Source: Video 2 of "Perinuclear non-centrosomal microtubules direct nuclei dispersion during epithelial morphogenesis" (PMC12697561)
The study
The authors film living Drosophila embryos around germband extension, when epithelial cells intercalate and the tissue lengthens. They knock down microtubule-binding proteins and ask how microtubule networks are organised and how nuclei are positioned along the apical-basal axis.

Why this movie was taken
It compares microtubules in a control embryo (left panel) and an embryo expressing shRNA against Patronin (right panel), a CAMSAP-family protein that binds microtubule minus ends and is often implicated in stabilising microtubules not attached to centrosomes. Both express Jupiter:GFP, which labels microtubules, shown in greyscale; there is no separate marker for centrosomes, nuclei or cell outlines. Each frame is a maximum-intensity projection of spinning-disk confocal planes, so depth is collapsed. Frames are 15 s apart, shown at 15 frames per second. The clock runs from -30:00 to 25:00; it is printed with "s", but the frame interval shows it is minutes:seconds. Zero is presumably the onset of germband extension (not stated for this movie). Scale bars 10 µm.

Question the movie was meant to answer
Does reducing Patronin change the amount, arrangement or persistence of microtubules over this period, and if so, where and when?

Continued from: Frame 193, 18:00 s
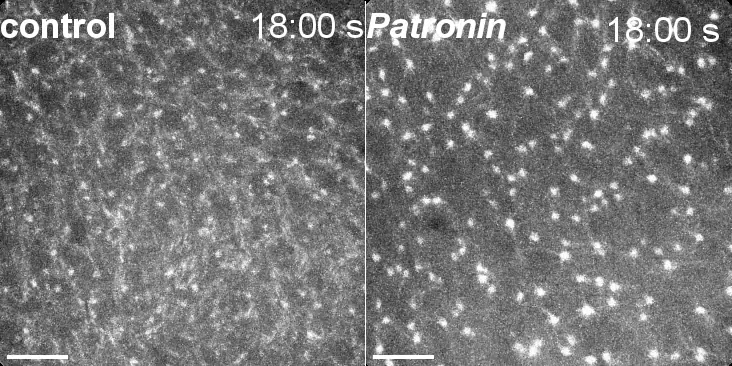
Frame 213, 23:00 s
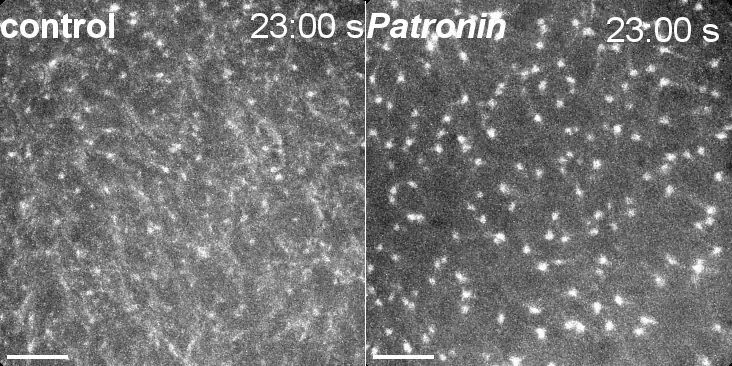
The control germband extends at its fastest rate seen so far. Cells stream roughly 18 µm in five minutes, now mostly sideways, and the sheet lengthens and narrows by about 6% per minute. Cells far along the axis of extension move more than twice as far as those behind them. Long oblique strands appear across the lower and right-hand cells, most clearly at 22:15, and partly soften by 23:00. Because these are largely different or reshaped cells from those at 18:00, this does not show bundles dispersing and re-forming in the same place. Bright foci remain embedded among the strands.

The Patronin-knockdown epithelium stretches too, at about half that rate and with little narrowing. Foci at the left edge travel about 1.5–4 µm left, central foci move little, and those on the right about 1–5 µm in the opposite direction, most in the upper field; all also drift toward the lower field. This graded divergence fits tissue extension better than whole-embryo drift, although neighbour exchange still cannot be shown. In a right-hand row, one elongated focus resolves into two by 20:30, nearly 3 µm apart at 23:00. One link in the upper right, about 7–8 µm long, lasts from about 20:30 to 23:00, and another is clearest at 21:15 before fading. No dense network forms around them.

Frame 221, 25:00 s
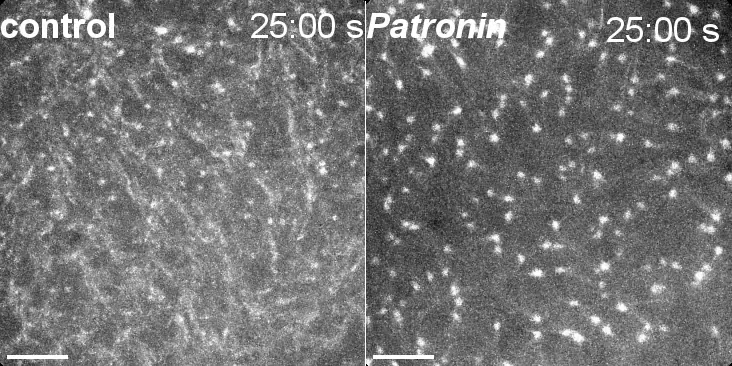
The control tissue is still streaming sideways, by about 7 µm in two minutes, and still lengthens and narrows, by roughly 3–4% per minute. Its dense microtubules travel with it. In the upper-right cells, a clear space opens between strands from about 24:00, reaching roughly 6 µm wide by 24:45. A bundle along one side looks straighter and longer at 25:00, while foci and short strands line the opposite side. A nucleus could be coming into the imaged planes, or the moving cell could be changing shape or tilt. Long oblique strands also sharpen elsewhere.

The Patronin-knockdown epithelium still stretches, at about 2% per minute: most foci drift about 1–2 µm, mainly toward the lower field, with the left and right edges parting slightly. Thin strands persist among the upper-right foci without thickening.

Through to the end, two differences stand out. Control cells lost their bright centrosomal clusters long before extension and kept a dense network elsewhere. Patronin-knockdown cells still keep most of their clear microtubule signal at the likely centrosomes, although these foci are smaller than at the start, with few microtubules away from them. Nuclear displacement along the apical-basal axis cannot be judged from this projection.

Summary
Each cell's microtubule network appears to shift from centrosome-focused arrays to a population spread around nuclei and along cell sides. At -30:00 both embryos carry similar numbers of asters. In control cells the bright clusters shrink to about a sixteenth of their initial area by -15:45 and do not return, while typical brightness elsewhere changes little. Perinuclear baskets are widespread by -19:30, blur by -15:45 and return from about -14:45; roughly parallel strands, probably lateral bundles, fill the lower field by -09:15 as that side of the sheet is pulled or tilts. From about 07:15 the control tissue turns, then streams at 3–4 µm per minute, lengthening along one axis and narrowing along the other by up to 6% per minute. Its network stays dense, but cells are carried through the field, so later changes of texture partly reflect different or reshaped cells.

Patronin-knockdown cells keep compact, often paired foci, probably centrosomal asters, from -30:00 to 25:00, although these get smaller. Thin strands outline nuclei or link foci but never build a dense network. Their tissue shears from about 00:00 and lengthens by about 3% per minute late, with little narrowing.

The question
The movie answers partly. Reducing Patronin changes arrangement and visibly lowers microtubule signal away from the foci at every stage. The difference is present at -30:00, so its onset was missed. It widens between about -23:00 and -15:00, when control asters dissolve and baskets form, but knockdown foci stay: their bright area halves by -15:45, where the control's falls about sixteenfold. Bleaching or brightness scaling alone does not explain such unequal loss, although depth may contribute. Total amount is not measured.

Persistence therefore differs by population. Centrosomal clusters last longer without Patronin, whereas many non-centrosomal fibres fade within 30 s. Yet one link lasts from 08:30 to 11:30, so not every bundle is short-lived. Poor stabilisation of released minus ends is a plausible explanation but is not observed. With one embryo per condition, neither variability nor nuclear depth can be judged.

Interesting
1. Knockdown tissue lengthens more slowly than the control and shows little convergence in view. A dense network might support extension, or the two fields may lie at different positions or stages. The difference in movement is secure for these two embryos, its cause a guess. Tracking membranes in several stage-matched embryos would test it.

2. A few knockdown links survive as their foci separate, such as the one from 08:30 to 11:30. They could be centrosome-anchored bundles protected by another factor, such as a crosslinker. Their persistence is moderately secure, their anchoring a guess. Centrosome and plus-end markers, with local laser cutting, would test it.

3. CLASP knockdown, in another movie of the same paper, also leaves compact foci with sparse fibres. Losing the non-centrosomal population may therefore follow from weakened stability generally, not only from unprotected minus ends. The resemblance is clear, the shared cause uncertain. Imaging Patronin in CLASP-depleted cells, and the reverse, would separate these possibilities.

